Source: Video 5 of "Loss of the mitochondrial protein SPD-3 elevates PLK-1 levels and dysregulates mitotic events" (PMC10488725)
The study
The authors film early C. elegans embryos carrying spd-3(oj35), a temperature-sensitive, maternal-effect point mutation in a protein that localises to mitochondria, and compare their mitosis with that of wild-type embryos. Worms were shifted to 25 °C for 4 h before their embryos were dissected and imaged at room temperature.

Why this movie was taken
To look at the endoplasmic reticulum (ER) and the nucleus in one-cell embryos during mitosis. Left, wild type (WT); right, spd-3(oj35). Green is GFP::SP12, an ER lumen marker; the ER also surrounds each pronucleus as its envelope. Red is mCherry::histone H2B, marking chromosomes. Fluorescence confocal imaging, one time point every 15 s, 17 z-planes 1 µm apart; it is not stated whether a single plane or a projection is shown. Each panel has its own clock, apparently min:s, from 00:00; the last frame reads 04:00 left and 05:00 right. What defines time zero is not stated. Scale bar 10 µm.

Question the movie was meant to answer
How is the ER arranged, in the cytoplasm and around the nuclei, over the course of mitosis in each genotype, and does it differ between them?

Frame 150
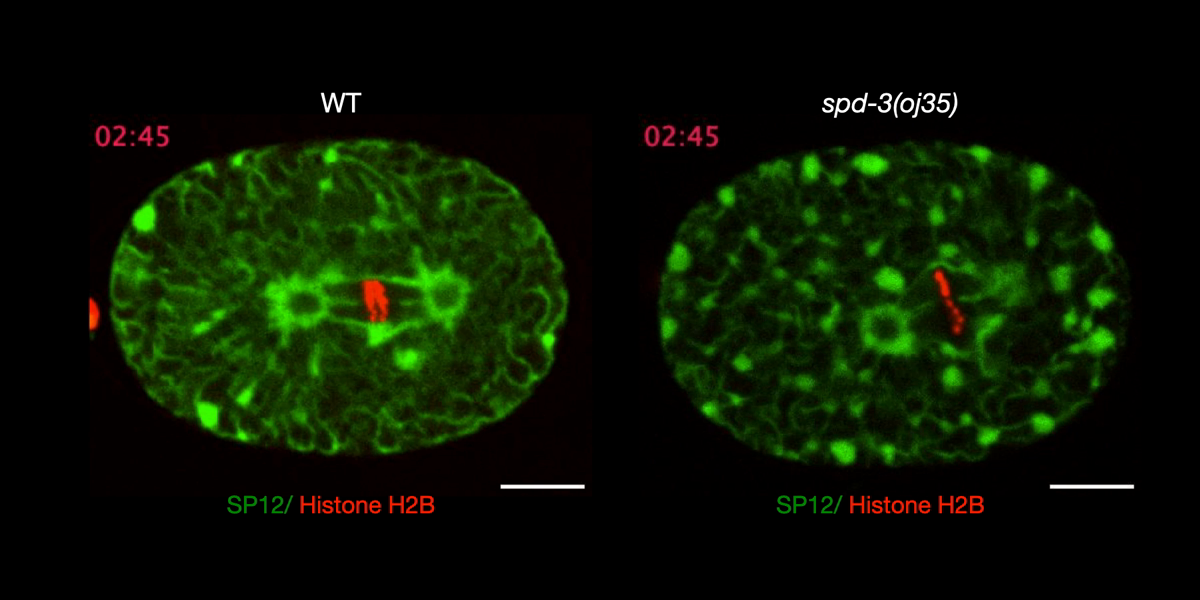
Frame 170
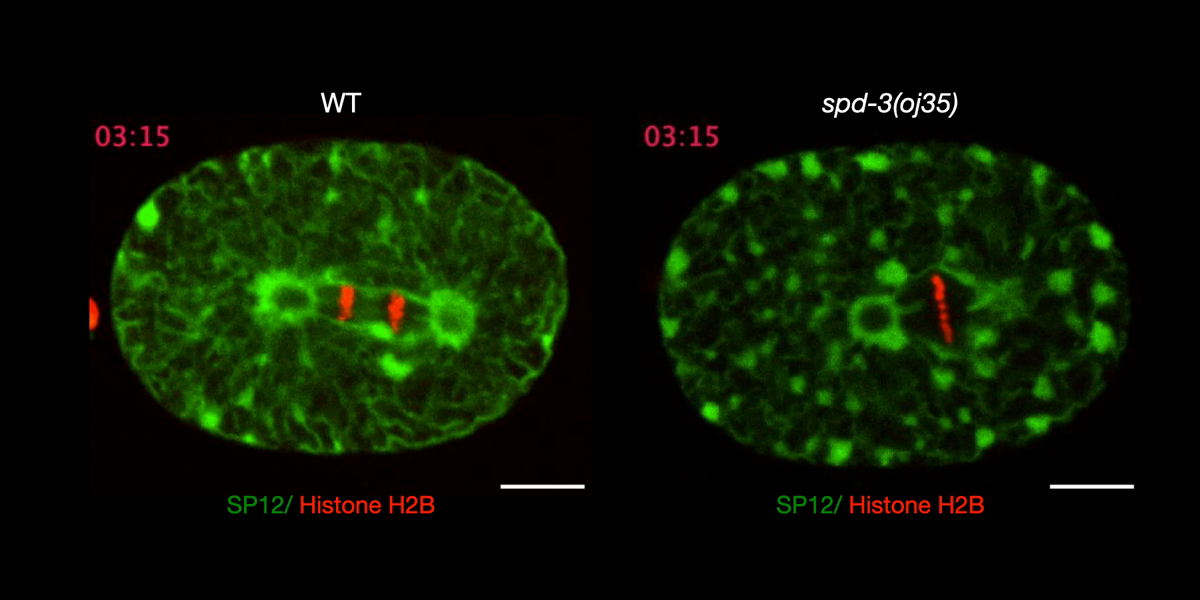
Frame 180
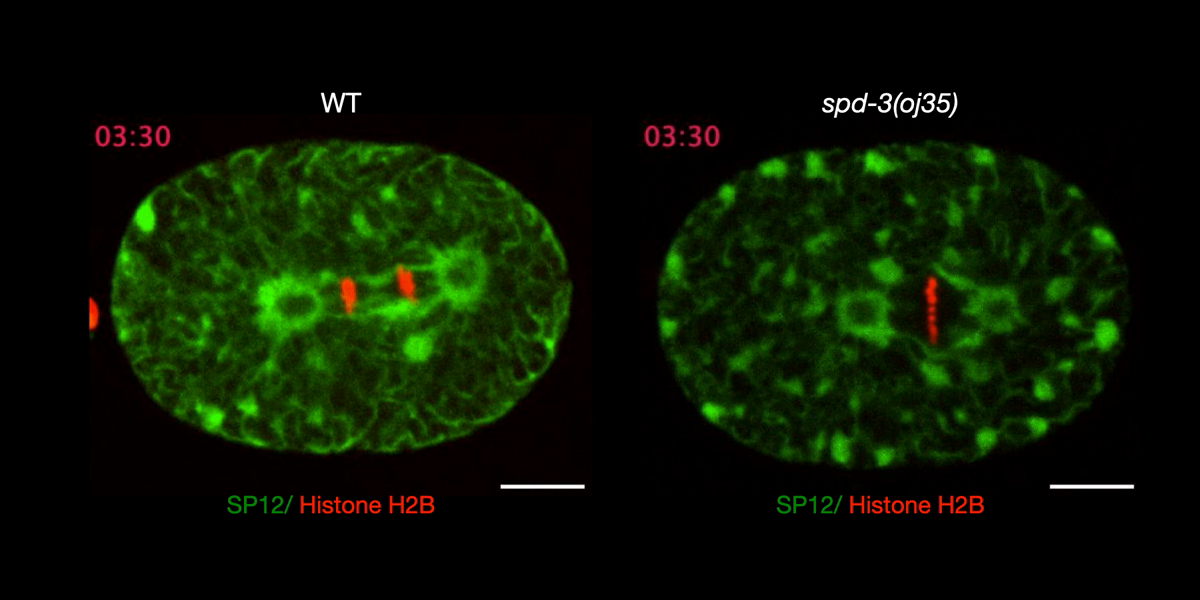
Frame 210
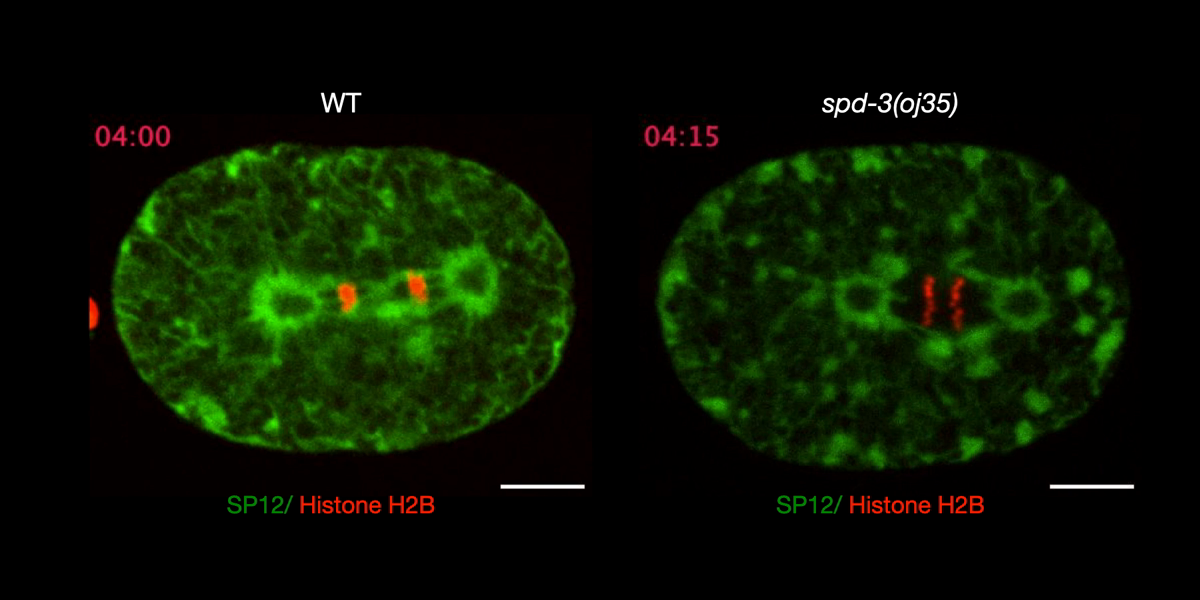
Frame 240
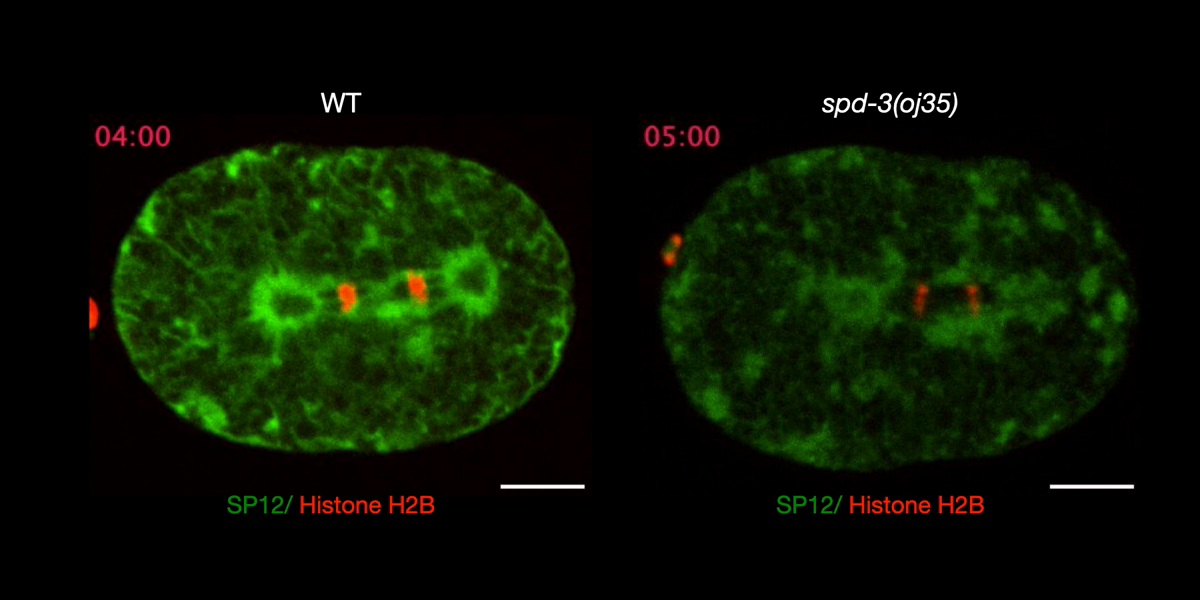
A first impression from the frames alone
Mutant sisters separate almost only by spindle elongation; the early approach to the poles is weak or missing. In wild type, each sister set moves from about 8 to 6.5 µm from its ER-ring centre within about 30 s of splitting. In the mutant, the sets stay roughly 7-8 µm from their poles from 04:00 to 04:45, while the poles separate at about the wild-type rate. A general energy shortage should slow both movements, so this points to kinetochore microtubules or their depolymerisation. How a mitochondrial protein would affect that is not explained by the background. One embryo per genotype, 15 s sampling and ER rings used as pole markers are the main limits.

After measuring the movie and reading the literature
Mutant chromosomes may approach spindle poles less
In one worm embryo with a faulty mitochondrial protein, sister chromosomes came apart mostly because the spindle lengthened, with less than the normal small early movement toward the poles; a second embryo agrees only within measurement error and a third seems to show part of that movement.

The tests this claim most needs could not be run: chromosome-to-pole distance in 3D, and in enough embryos. Of three oj35 embryos with pole markers, the deficit is clear in one, within error in one and not supported in one.

In a worm zygote most sister separation comes from the poles moving apart (anaphase B). A recent preprint, the nearest paper I opened, also finds a small poleward movement driven by the kinesin KLP-7, followed by a drift back. The question is whether spd-3(oj35) embryos lack it.

In Video 5, with fitted ER-ring centres as poles, wild-type chromosomes go from 7.93 to 6.80 um in 30 s; the mutant's go from 7.92 to 7.70, and to 7.54 by 45 s. A second ring finder agrees at 30 s. Plate width and ring growth do not explain the contrast. Matching on sister separation instead of time shrinks it to about 0.55 against 0.22 um. The last mutant frame reads 6.5-6.6 um but is out of focus and excluded.

Elsewhere the answer is mixed. In Video 2, with centrosomes marked, wild type shortens about 0.6 um and the mutant about 0.1; a stricter pole threshold makes the mutant 0.35, so the error is about 0.4 um. Wild-type dips vary: one readout of apparently the same control embryo gives only about 0.5 um with return, a Mad2(RNAi) control reaches about 1.4 um in the end, and the Video 8 control about 0.5 um at 30 s. The Video 8 mutant, badly misaligned, shortens roughly 0.6-0.7 um in its readable chromosomes. Fig S8A stills suggest about half the wild-type dip (by eye). The observation is therefore a reduced and variable approach, not an absent one.

The mechanism is untested. The reader argued that poles separate at a normal rate, so kinetochore microtubules must be at fault; but pole separation is 16% and 24% slower in the two measurable mutants. Altered cortical pulling or tension is at least as plausible: PAR-2-depleted zygotes show static chromosomes, oj35 spindles are misaligned and the Fig S9 caption reports reduced dynactin. Yet GPR-1/2 depletion, which also lowers pulling, leaves sustained poleward movement, so this is not a clean prediction. Raised PLK-1 acting on KLP-7 is possible without direct evidence. Tilt and embryo variation remain serious rivals.

The source figures I opened (3, S2, S5, S8) and the passages searched contain no chromosome-to-pole distances; several figures, including S9, were not opened. What is left as new is a possible reduction of zygotic anaphase A in spd-3(oj35), scored as a modest new case of a known kind.

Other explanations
1. Tilt, projection, focus and pole definition make most of the effect: about 35%. For: mutant posterior ring out of focus until 03:30; tilt relaxing in anaphase would hide shortening; no 3D test possible; threshold moves Video 2 by about 0.4 um. Against: both rings sharp 03:45-04:30, two ring methods agree, Video 2 goes the same way.
2. Embryo-to-embryo variation: about 35%, overlapping rival 1. For: WT dips range about 0.5-1.1 um at 30 s; Video 8 and Fig S8A mutants shorten partly.
3. Kinetochore-microtubule depolymerisation impaired (reader's claim), e.g. PLK-1 acting on KLP-7: about 15%. For: KLP-7 drives the WT movement; PLK-1 is raised in oj35; abstracts report human Plk1 regulating MCAK. Against: nothing measures this in oj35, and pole separation is also 16-24% slower, weakening the argument that only one movement is hit.
4. Wide plate geometry alone: about 10%. Euclidean distance keeps the contrast.
5. General energy shortage: about 5-10%. For: both movements are slower. Against: the Fig S4 caption reports increased metabolic rates (panel not opened).

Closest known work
PMC12621997 (opened, passages), nearest: control C. elegans zygotes show poleward then anti-poleward anaphase displacement, driven by KLP-7 and restrained by tension; PAR-2 loss leaves chromosomes static relative to poles. Same: the WT dip and slight rise in Video 5, and a near-static state. Left as new: only that it may be reduced in spd-3(oj35), clear in 1 of 3 embryos. PMC10488725 (source, passages): alignment, onset length and PLK-1, no A/B split. Abstracts only, not opened: PMC1853238 (Plk1 inhibition blocks anaphase B, not A), PMC4466640 and PMC4102797 (Plk1 regulates human MCAK), PMC11634037 (kinetochore PLK-1 in C. elegans). My searches found no paper on anaphase A in spd-3.

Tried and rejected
Frozen or repeated frames (real updates every 15 s). Panel scale mismatch (bars equal; the 7.6 px/um used for the Video 2 mutant in a check was wrong and replaced by 8.0). Wide plate as sole cause (Euclidean). ER-ring growth: chromosome-to-ring gap falls 5.57 to 4.38 um in WT and 5.41 to 5.02 in the mutant. No room to move: half-spindle before anaphase 8.17 (mutant) against 8.30 um (WT) in Video 5. Frame 175 right ring (mutant) and frame 241 discarded as out of focus. Scripts in checks failed. Energy shortage was not excluded by measurement.

